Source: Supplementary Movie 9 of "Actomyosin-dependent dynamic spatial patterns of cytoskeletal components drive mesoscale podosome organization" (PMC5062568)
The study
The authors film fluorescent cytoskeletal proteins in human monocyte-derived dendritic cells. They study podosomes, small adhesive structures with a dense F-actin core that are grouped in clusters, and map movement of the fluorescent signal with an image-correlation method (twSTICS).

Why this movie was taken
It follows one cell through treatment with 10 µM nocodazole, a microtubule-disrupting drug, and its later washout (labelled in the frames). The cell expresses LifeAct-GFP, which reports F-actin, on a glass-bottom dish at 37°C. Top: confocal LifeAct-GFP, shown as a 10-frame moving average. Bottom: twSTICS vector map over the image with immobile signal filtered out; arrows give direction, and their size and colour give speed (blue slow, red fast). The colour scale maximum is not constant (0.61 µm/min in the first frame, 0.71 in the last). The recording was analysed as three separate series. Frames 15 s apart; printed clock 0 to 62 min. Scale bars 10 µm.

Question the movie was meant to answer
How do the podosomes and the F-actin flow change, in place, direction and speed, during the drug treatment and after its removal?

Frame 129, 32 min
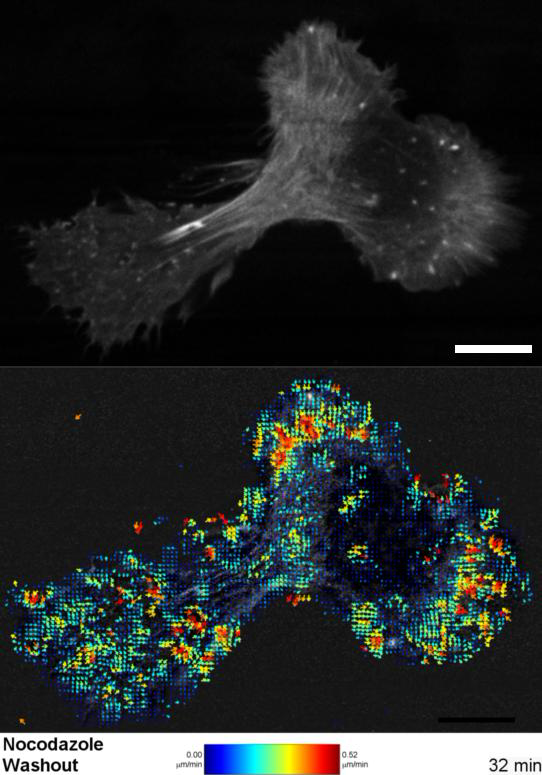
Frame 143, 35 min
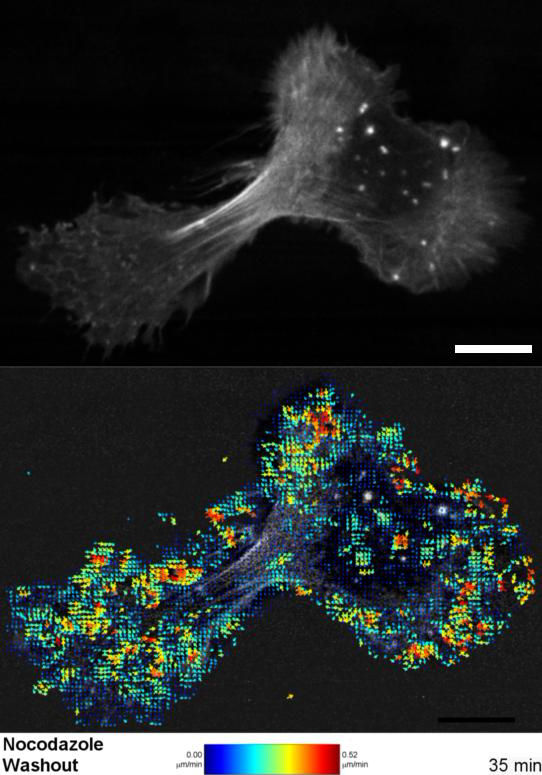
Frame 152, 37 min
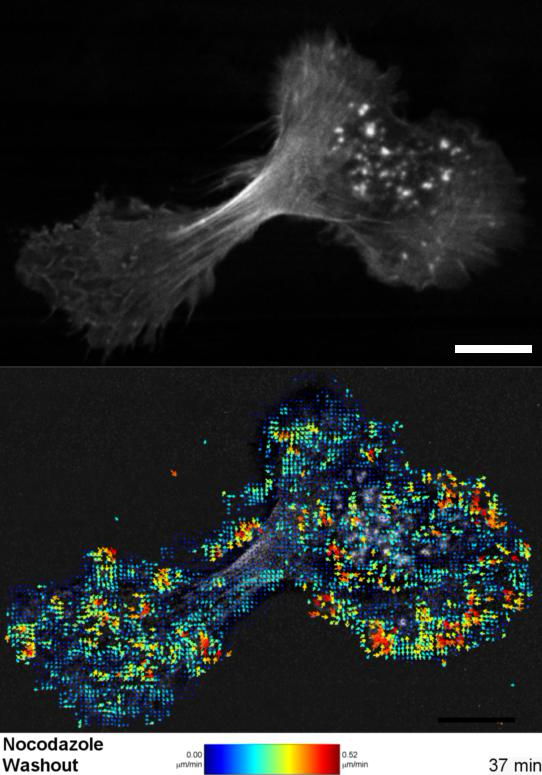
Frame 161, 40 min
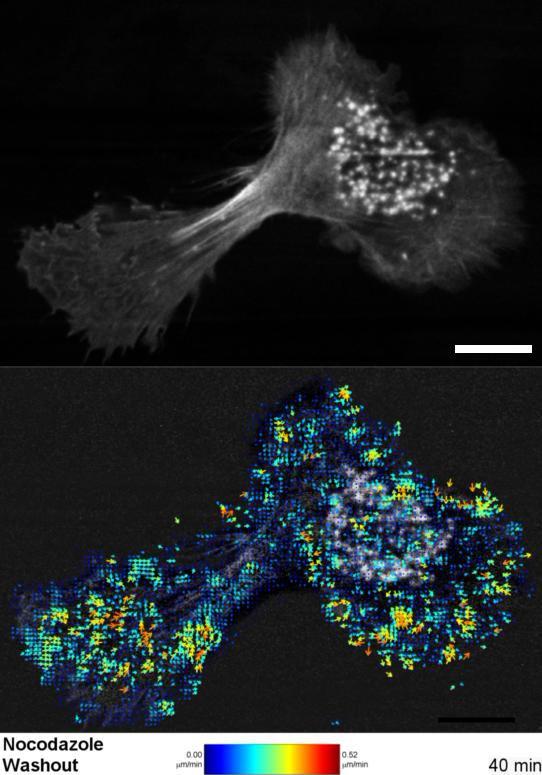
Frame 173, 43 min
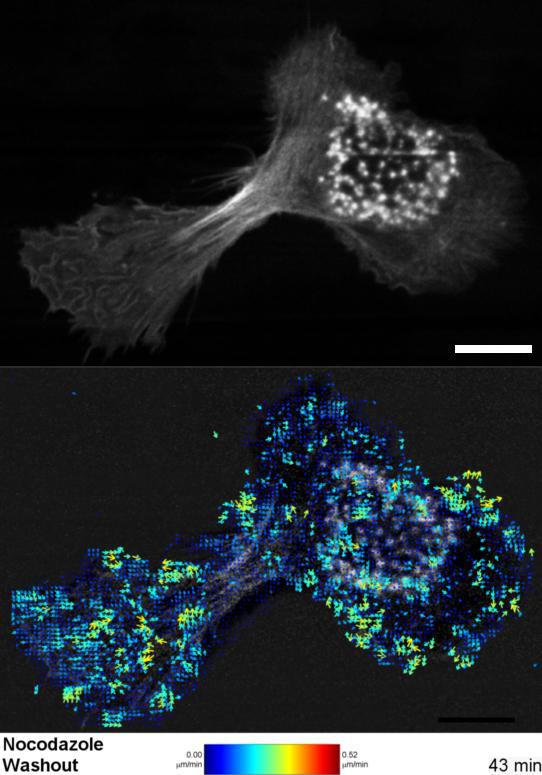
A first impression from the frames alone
The new podosome cluster forms in the lobe's still, actin-poor zone, not in its active rim. Seen: from about 28 to 33 min the lobe splits into a dark centre with almost no mapped flow and a rim with radial bundles and flow up to about 0.5 µm/min. From 33 to 40 min the new cores fill mainly the still zone, and the rim stays podosome-free to the end. Established: high contractility tends to favour stress fibres and focal adhesions over podosomes. Inference: low flow or low tension may mark where assembly is permitted, so the map before recovery could predict the cluster's footprint. The dark zone may instead lie under the nucleus or a thicker part of the cell, or be still only because it holds little LifeAct signal.

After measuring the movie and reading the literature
New podosomes regrow around the actin-poor cell centre
After a microtubule drug is washed out, one dendritic cell regrows its podosome cluster in and around a smooth, actin-poor central patch; where actin is sparse predicts the site modestly, while the mapped slow flow predicts it no better than chance in the cell interior.

The main prediction failed where it could be tested: in the interior of this one cell, low flow before recovery forecasts the new cluster no better than displaced copies of the same map (AUC 0.54 and 0.60, p=0.43 and 0.32), whereas low actin does modestly (0.68 and 0.70, p=0.03 and 0.008). Tests of tension, myosin and nucleus cannot be run on this movie.

What is seen is real. After nocodazole the lobe divides into a smooth elliptical zone, roughly 11 by 14 um, with little LifeAct and few bundles, and a rim with radial bundles and flow. Speed is near zero in the zone and about 0.25 um/min in the rim, and equally dim lobe pixels elsewhere are fast, so the contrast is not only lack of signal. By 40 min the new cluster covers 96% of the zone, just above the 92% expected at the 95th percentile of random placements.

But about half the cluster lies outside the zone. New core-like spots arise equally per area in zone and rim until about 36 min, and only then favour the zone. Slow, actin-rich regions stay mostly empty, while dim regions fill whether slow or fast. I also tested whether seeds survive better in the zone: 2 of 4 against 4 of 17 in the rim, not distinguishable, so that idea is dropped.

The dark zone opens inside the old cluster as it dissolves, before the flow contrast exists. The likeliest reading is that podosomes re-form in and around this bundle-poor central territory and spread outward, its stillness being a by-product. Why it is bundle-poor is untested; its outline suggests the nucleus or cell body above. Centrality alone explains much of the pattern.

Including this cell, an actin-poor centre filled by the new cluster is seen in 2 of 3 washout cells. In Movie 12, cell 1 agrees, though distance from the edge does as well; cell 2 does not, its cluster forming beside a scratch while a large vector-free area stays empty. In drug-free cells podosomes often line the edge.

The paper already states that reformation starts from a few podosomes in the centre and spreads radially, and Fig. 4a shows this cell doing so. It does not relate the site to the earlier actin or flow map. Opposition between contractility and podosomes is known, but nothing here measures it; the paper's images show myosin IIA throughout untreated clusters. What remains is a modest correlation with low actin in one tested cell.

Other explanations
1. Nucleus or thick cell body above the zone makes the dark disc (about 35% as cause of the disc; compatible with the best explanation). For: smooth ellipse of about 11 x 14 um that drifts left during treatment; a dark podosome-free crescent remains left of the cluster at frames 210-249. Against: nothing direct; no nuclear or transmitted-light channel in this movie, so untested.
2. Simple centrality (about 35%, overlapping). For: over the whole lobe distance from edge gives AUC 0.77-0.81 against 0.73-0.80 for low flow, and it equals or beats low actin in Movie 12 cell 1. Against: low actin still separates within bands of equal edge distance at frames 154-163 (0.59-0.78); drug-free cells place podosomes at edges.
3. Low flow or low tension permits assembly, so the flow map predicts the footprint (about 8%). For: zone slower than matched-dimness pixels; whole-lobe AUC 0.73-0.80, but that includes the fast rim; low-flow AUC 0.63-0.72 in Movie 12 cell 1. Against: interior AUC no better than displaced maps, slow bright areas mostly empty, Movie 12 cell 2 at first reformation. The source figures show myosin IIA between and around podosomes within untreated clusters, so a mature cluster is not a myosin-free place; this does not test nucleation.
4. Low flow purely a low-signal or filtering artefact (about 10%). For: fewer saturated arrows in the zone (0.47 against 0.83, a check, larger outline). Against: equally dim lobe pixels are fast.
5. Memory of the old cluster site alone (about 10%). For: 54% of the new cluster lies in the old footprint. Against: it covers 39% of that footprint and its centroid moved about 60 px, 8 um, toward the body.

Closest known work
Nearest: PMC5062568 (source, opened): same cell, central reformation stated and shown. Left as new: only that low LifeAct before recovery, not low flow, modestly marks the site, in 1 cell with a null test.
PMC6401089 (opened): human dendritic cells, nocodazole washout for synchronised de novo podosome formation; the passages read score cells with podosomes, not where they form.
PMC13297140 (opened): mouse dendritic cells, nocodazole reduces podosomes and enlarges focal adhesions, washout restores clusters mostly at the leading edge; fixed cells, a different site, no flow.
PMC5802837 (opened): macrophages, discrete zones of actomyosin contractility, supervillin hyperactivates myosin and leads to podosome dissolution; no washout, precursors peripheral.
PMC9953007 (opened): review of adhesion mechanics; no direct match.
PMC7877910 (abstract only): stress fibres can form preferentially beneath the nucleus, which weakens the nucleus rival.
Memory only: reports of local inhibition of contractility at podosome sites in smooth muscle and podosome-like adhesions without traction; not found by search.

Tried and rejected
Dropped on re-check: survival of seeds in the zone and loss in the rim. First outline (Otsu) too generous (177 um2, solidity 0.79); replaced by one stable between thresholds 28 and 36. Whole-lobe AUC for low actin (0.63-0.69) is lowered, and for low speed raised, by the cell rim, so both were repeated in the interior and against displaced maps. A first Movie 12 measurement was misaligned for cell 2 and contaminated by text and edge spots; one rerun crashed; a check is the corrected version, though a few edge spots and scratch signal remain. Speeds decoded from arrow colours are approximate. The displaced-map p-values are nominal and come from one cell.

